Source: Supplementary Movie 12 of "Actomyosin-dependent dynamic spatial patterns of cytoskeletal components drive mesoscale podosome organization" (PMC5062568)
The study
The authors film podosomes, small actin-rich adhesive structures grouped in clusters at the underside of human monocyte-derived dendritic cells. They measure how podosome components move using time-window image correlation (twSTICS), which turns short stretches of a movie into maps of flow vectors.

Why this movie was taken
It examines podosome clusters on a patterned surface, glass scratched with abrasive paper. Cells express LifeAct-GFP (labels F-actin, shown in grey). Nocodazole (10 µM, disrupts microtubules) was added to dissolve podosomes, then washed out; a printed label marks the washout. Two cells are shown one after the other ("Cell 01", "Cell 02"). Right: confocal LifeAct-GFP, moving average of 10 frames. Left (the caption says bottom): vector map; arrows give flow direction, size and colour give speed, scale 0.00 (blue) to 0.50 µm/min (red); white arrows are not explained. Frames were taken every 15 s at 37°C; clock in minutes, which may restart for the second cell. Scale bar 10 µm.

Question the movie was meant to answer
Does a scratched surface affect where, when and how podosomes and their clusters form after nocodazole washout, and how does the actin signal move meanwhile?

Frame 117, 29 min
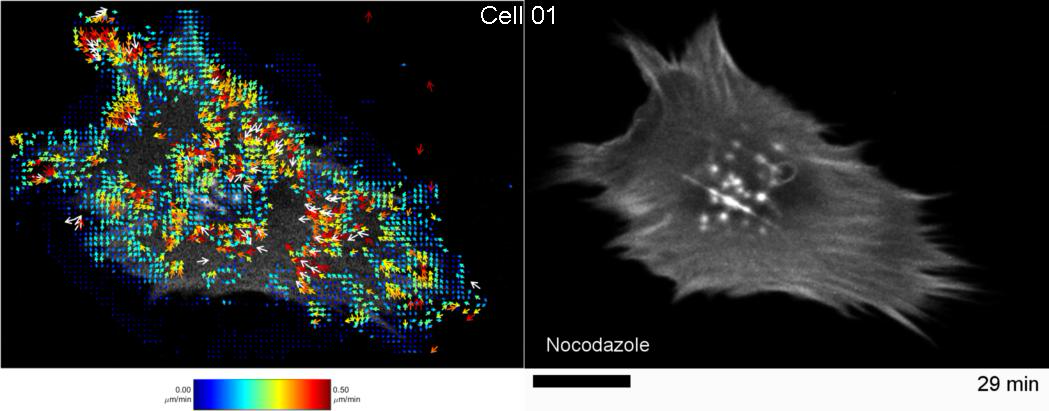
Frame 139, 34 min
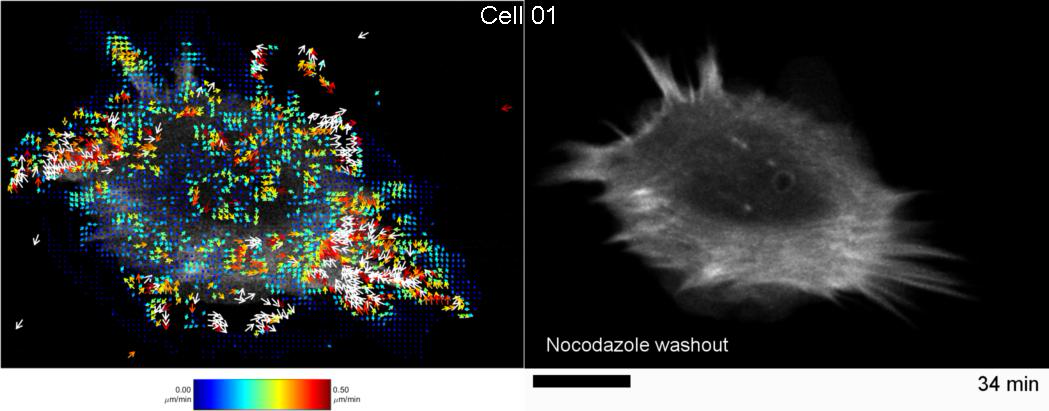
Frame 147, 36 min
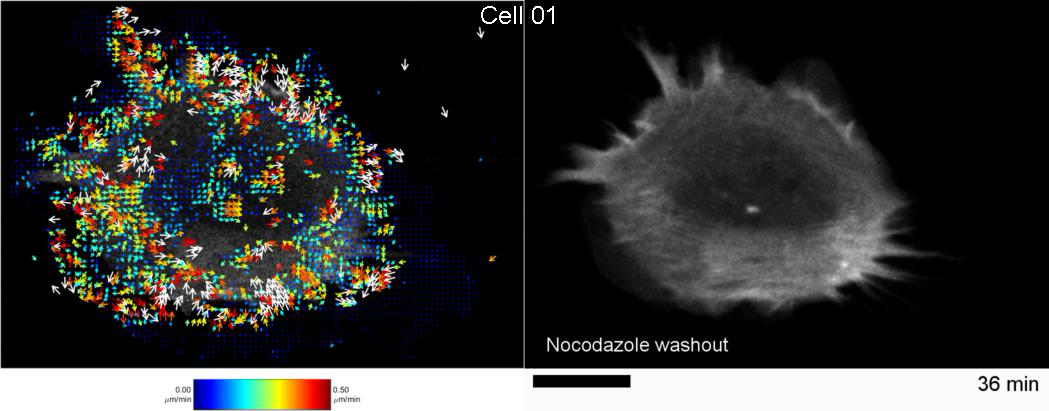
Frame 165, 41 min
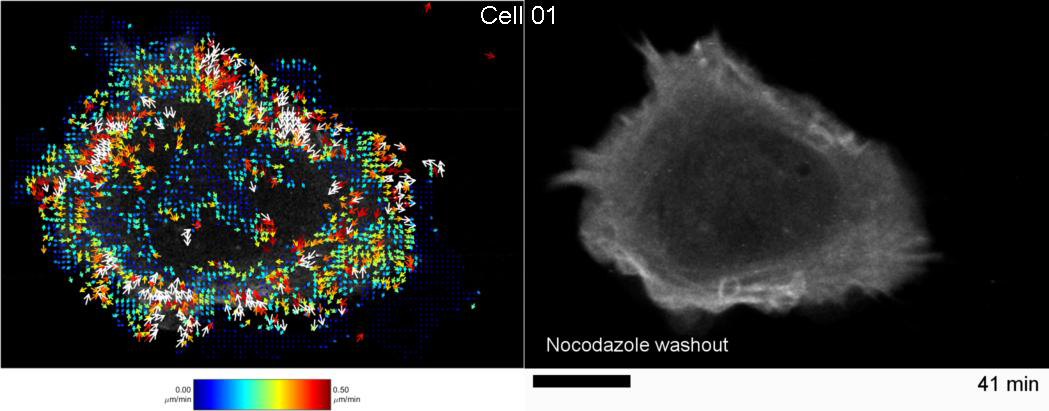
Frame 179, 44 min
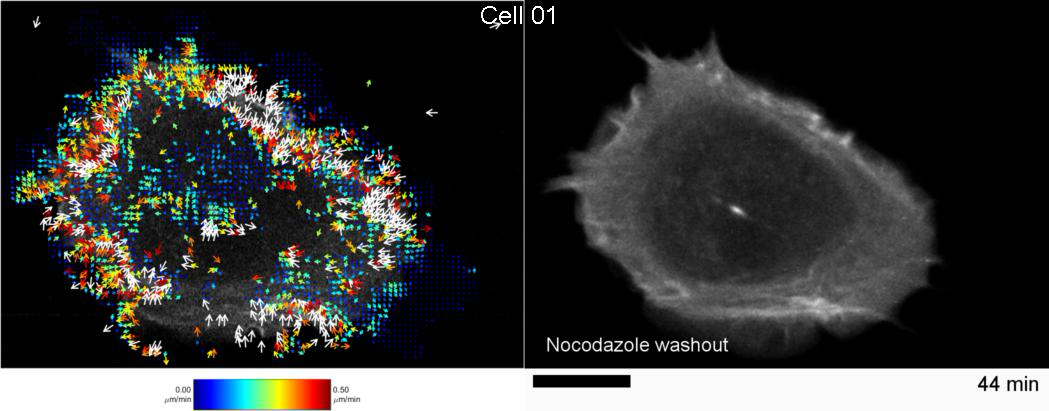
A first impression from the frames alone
Last site lost is nearly the first site rebuilt: a hot spot on the scratch line. Seen: the last fragment of the main row fades at about 31-32 min. The bright spot at 34-36 min, the short-lived spot at 39 min and the lasting focus at 43-44 min all appear on the same axis, and most lie within roughly 1-2 µm of where that fragment disappeared. The rest of the 15-20 µm line stays bare until growth spreads from this focus. Inference: the scratch explains the line but not why one point on it fires repeatedly. A local defect, leftover integrin or vinculin adhesion, or a fixed cellular landmark (cell centre, microtubule-organising centre) could hold the memory.

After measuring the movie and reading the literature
Some podosomes return to their old spots
After a drug dissolved a dendritic cell's podosomes (small actin feet), one regrew within about 0.1 µm of its old place on a scratch in one cell and a small group regrew in its old pattern in another, but the last site lost was not reliably the first or lasting site rebuilt.

When nocodazole strips a dendritic cell of podosomes and is washed out, do new ones remember where the old ones were? The first reader suspected one hot spot on a scratch in Cell 01. The decisive tests, many rows, repeated drug cycles, adhesion labels or a relief map of the glass, cannot be run on these movies. Those that can give a mixed answer.

Part of the observation holds. On the main row the last fragment fades at 2.1 µm, the signal sits at background for frames 131-133, and a new spot rises within about 0.1 µm of the same place, while a podosome on the next row stays bright, so focus did not slip. The gap is about three minutes.

The rest does not carry the headline. That is 1 of 7 early positions on the row; the 39-minute focus is 4.7 µm away. The lasting focus is nominally 0.9 µm away, but drift along the row is unmeasured. The last podosomes lost in the cell, on row 2, were rebuilt late. With the shift limited to the scratch's own drift, the early regained pattern in Cell 01 matches the old one no better than chance, P 0.32-0.55. The cell centroid lies near the same point, and the authors report central starts on flat glass, so position and memory are confounded.

Cell 02 gives the better case. One group away from the visible scratches vanishes, and 4 of 4 first-regained spots fit old sites within 0.3 µm. Against rotated and mirrored patterns, 11 of 12 frame pairs give P below 0.01 and one gives 0.036. One spot lies 7.67 µm from the scratch before and 7.68 after. But this is one group in one cell, chosen after viewing, and the first large new cluster there arose where no podosomes had been. The flat-glass cell in Movie 9 shows no pattern return, P 0.24-0.99.

What is seen is position. The cause is untested: small pits in abraded glass and surviving adhesion remnants both fit, and the flat-glass result leans weakly toward pits.

The paper shows the lasting focus in Fig. 5f-g and calls scratches nucleation sites, but leaves dissolution out. Supplementary Fig. 1 shows vinculin on scratches in fixed cells only. The nearest known result, in mouse dendritic cells, is that persistent beta2 integrin arrays re-host actin cores at about 17% of sites. What is left as new is modest: return after drug-induced loss, at one site and one group.

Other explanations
1. Cell-centre bias alone (about 0.25). For: centroid close to last loss and lasting focus. Against: does not by itself give a 0.1 µm return or the peripheral group in Cell 02; dark-zone centre about 2 µm away at first return.
2. One special defect on the Cell 01 row as the whole story (about 0.05). For: an early, exact return. Against: six other early positions differ, with the drift caveat for the lasting focus.
3. Podosome never fully dissolved, remnant below detection (about 0.15, overlaps with the remnant version of the best explanation). For: gap only about 3 min. Against: site at background in frames 131-133.
4. MTOC landmark: not testable, no label.
5. Focus, splice or registration artefact (under 0.05 for the first return): row-2 control bright, joins at frames 91 and 182. It does limit the lasting-focus comparison.
6. Chance: a 0.1 µm match on a roughly 15 µm row is about 1-2% for one focus, but about 10% when any of 7 positions could have matched, and more with centre bias (inference). Not excluded in Cell 01. In Cell 02 unlikely by checks, though the group was picked after viewing.

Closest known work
PMC4179490 (opened): mouse dendritic cells; long-lived beta2 integrin arrays host repeated actin cores 'at the same or adjacent sites', about 17±3% of sites. Same: a core disappears and returns at one site. Different: spontaneous turnover in a live cluster with integrin imaged; no nocodazole, no scratch, no loss of a whole group. Left as new: return after drug-induced loss, for one site in Cell 01 and one four-spot group in Cell 02.
PMC5062568 (source, opened): nucleation on scratches and spreading growth; no comparison with sites of loss.
Seen in searches, not opened: PMC10202956 (podosome wave model), PMC3998073 (ILK and podosome stability). No paper on site return after nocodazole washout appeared in the searches, which cover only open papers by title and abstract.

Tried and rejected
Row-profile correlation to measure along-row drift: weak. Shift scan in Cell 01: flat. Fibre and ring patches as drift reference: move independently. Uniform-placement null in Cell 01: apparent matches mostly at a shift the scratch rules out, so replaced by a scratch-limited, row-preserving null, which is negative. Flat-glass nearest-neighbour and pattern tests: near chance. Movie 11: similar scratched cell, no dissolution; Movie 2: 3-min epifluorescence, no washout. Not possible here: many rows, repeated nocodazole cycles, adhesion or MTOC label, relief map.

